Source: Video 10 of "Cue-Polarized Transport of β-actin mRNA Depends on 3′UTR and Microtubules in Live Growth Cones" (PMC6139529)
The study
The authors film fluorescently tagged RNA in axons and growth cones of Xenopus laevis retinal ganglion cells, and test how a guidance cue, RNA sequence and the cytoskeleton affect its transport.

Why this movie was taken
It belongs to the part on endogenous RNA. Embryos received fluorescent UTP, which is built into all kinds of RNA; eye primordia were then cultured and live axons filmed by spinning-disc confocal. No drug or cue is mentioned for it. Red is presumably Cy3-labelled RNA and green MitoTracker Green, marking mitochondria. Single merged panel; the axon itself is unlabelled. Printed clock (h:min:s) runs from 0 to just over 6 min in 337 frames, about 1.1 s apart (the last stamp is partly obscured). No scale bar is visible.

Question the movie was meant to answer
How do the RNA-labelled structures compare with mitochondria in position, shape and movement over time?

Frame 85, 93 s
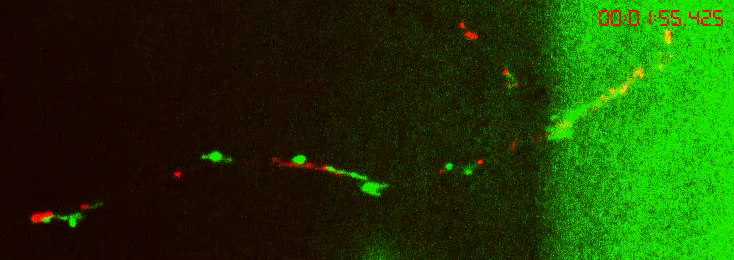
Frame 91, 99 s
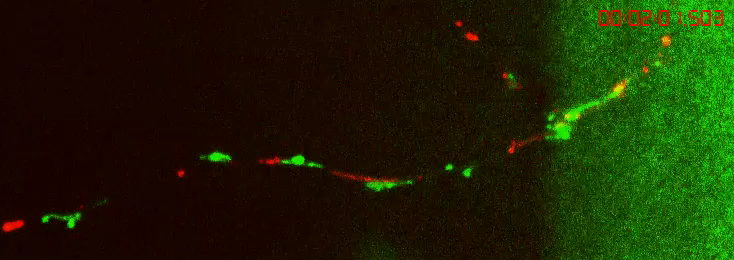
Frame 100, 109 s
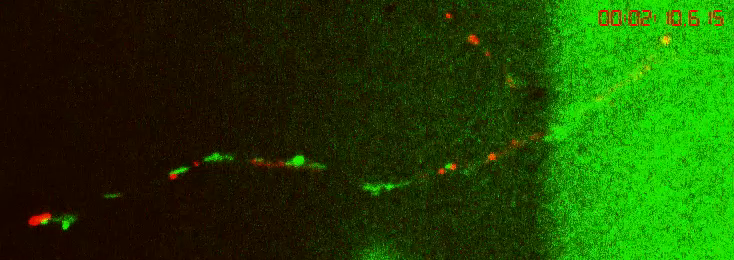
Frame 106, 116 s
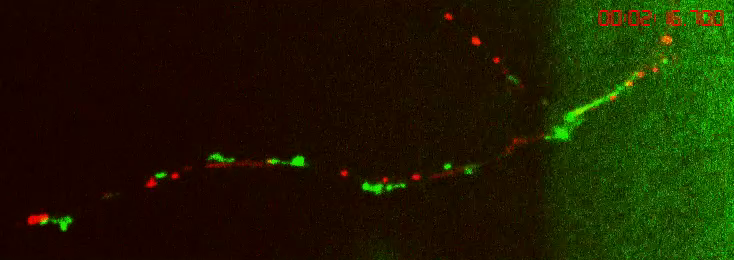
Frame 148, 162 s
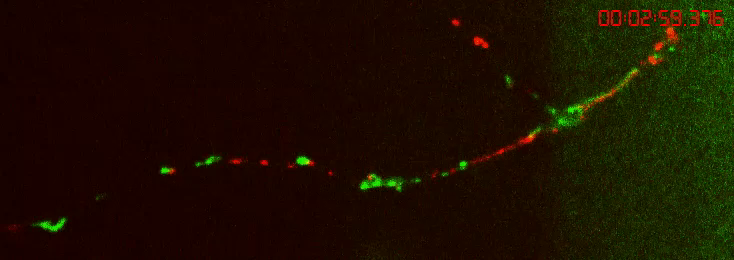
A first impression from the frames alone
Large RNA cluster slides to the tip of a thin mitochondrial extension, which shortens after the RNA leaves. Frames: at about 2:16 the cluster sits at the end of a short mitochondrial pair. By 2:26 a thin mitochondrial extension reaches outward past it. At 2:36 the RNA lies along that extension, and at 2:46 it sits at the extension's tip, joined to the parent body by a curved thread. By 2:56 the RNA lies beyond the tip, and by 2:59 the mitochondrion is short and bent. The extension appears before the RNA reaches its tip, so the RNA does not simply pull it out from the start. The two may share one microtubule, or an RNA-bearing membrane may contact the tubule and help stretch it until release. This is a specific spatial sequence, not a chance crossing, but it is a single event (inference).

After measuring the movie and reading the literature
RNA cluster rides along a thin mitochondrial thread
Once, in one axon, a mitochondrion put out a thin thread, an RNA cluster then ran along it and off its end, and the thread shrank; tracking gives no sign that the RNA drew the thread out, while a role of its departure in the shrinking is untested.

Cause cannot be tested in this movie, because tracks, motors and endosomes are unlabelled. What can be tested is order and coincidence, in one mitochondrion.

The described sequence is there. A two-lobed mitochondrion near the image edge puts out a thin thread, a large RNA cluster runs along it to the end, backs up once and leaves, and the mitochondrion becomes short and bent. Bleed is low, and the thread is seen where no red lies.

The thread grows while the cluster sits back over the parent body: at frame 125 the tip is furthest and the cluster's leading edge is still about 17 pixels behind. The tip then shortens from x 20 to 28 as the cluster comes outward, and lengthens as it steps back. Steps of RNA and tip show no significant coupling in four windows (7-12 steps each) or at any lag from -4 to +4 frames. This speaks against pulling. It does not rule out release, because the last shortening begins within about 2 seconds of the cluster's departure.

The same mitochondrion put out four detected threads, the large cluster was in view for one, and none of the four began with RNA beyond the tip. One had only trace RNA throughout; two were followed at once by RNA running outward. Two leave the image, so their tips are unseen. In the other complete exit of the cluster, frames 82-97, no thread appeared. In Video_9 worms cross and dwell on a mitochondrion without drawing a thread.

Some results lean the other way. Thread and RNA coincide more than expected across the whole period (24 frames against 10.4, p=0.044), though not once the claimed event is set aside (p=0.35, few frames). The tip also moved outward under the cluster at frames 109-111, and a bright green bulge accompanies the cluster in frames 126-138.

I infer that thread and RNA share a track. Rapid extension and retraction of thin mitochondrial tubules is known, and RNA-bearing late endosomes pause on mitochondria in these same axons. The source paper reports RNA worms brushing back and forth against mitochondria; the text passages and figures read show no thread. Some RNA granules there are LysoTracker-positive, so a membrane carrier is possible but untested here. A dark gap in frames 118-131 also leaves room for a separate thin mitochondrion. What is new is one coincidence of two known behaviours.

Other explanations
1. An RNA-bearing membrane helps stretch or hold the thread, then releases it (about 0.13). For: points a-e above. Against: no step correlation at any lag from -4 to +4; 0 of 4 threads began with RNA beyond the tip; 1 of 2 exits without a thread. Holding, as distinct from pulling, is the part least tested.
2. A second thin mitochondrion slid past or fused (about 0.12). For: a dark gap separates outer piece from body in frames 118-131; two lobes were already present in frames 74-107; a continuous curve shows only by frames 134-138. It would change the word 'extension' but not the lack of pulling.
3. Focus, autoscaling or bleed for the whole event (about 0.03): bleed is too low and the thread is seen where no RNA lies; focus does affect single tip readings.

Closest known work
Nearest opened: PMC6333918 (passages): same Xenopus retinal axons and Cy3-UTP RNA; Rab7a late endosomes carry RNA, pause at mitochondria, contacts can persist over 2 min, no fission seen. Same: RNA-bearing structures stopping on mitochondria. Differs: no thread growth or shortening tied to RNA in the passages read.
PMC7478960 (passages opened): mitochondrial dynamic tubulation; thin tubules extend and retract rapidly, KIF5B-driven on microtubules. Same: thread behaviour. Differs: mammalian cells, cargo is mitochondrial DNA inside the tubule, no external RNA.
PMC6139529 (source, opened): brushing back and forth.
Abstracts only, not opened: PMC9481926 (Cox7c mRNA moves with axonal mitochondria), PMC11318672 (mitochondria hitchhike on ER tubules), PMC10998583 (tail-like tubules and tensile force).
Left as new: one example of both behaviours coinciding in time and place. None of 8 searches returned an RNA carrier drawing out a mitochondrial thread in an axon.

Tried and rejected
RNA pulling the tip: not supported by order, step correlations or lag scan; windows are short. Bleed making the thread: rejected. Drift or repeated frames: rejected. Shortening only after release: only partly true. Coincidence of thread and RNA: above chance over the whole period (p=0.044), not outside the claimed event (p=0.35; few frames, low power). A strictly RNA-free control was not achieved. Speed and length in micrometres: no scale. Video_9 after about frame 113: mitochondrion left the sampled line, not used. One script gave no output.

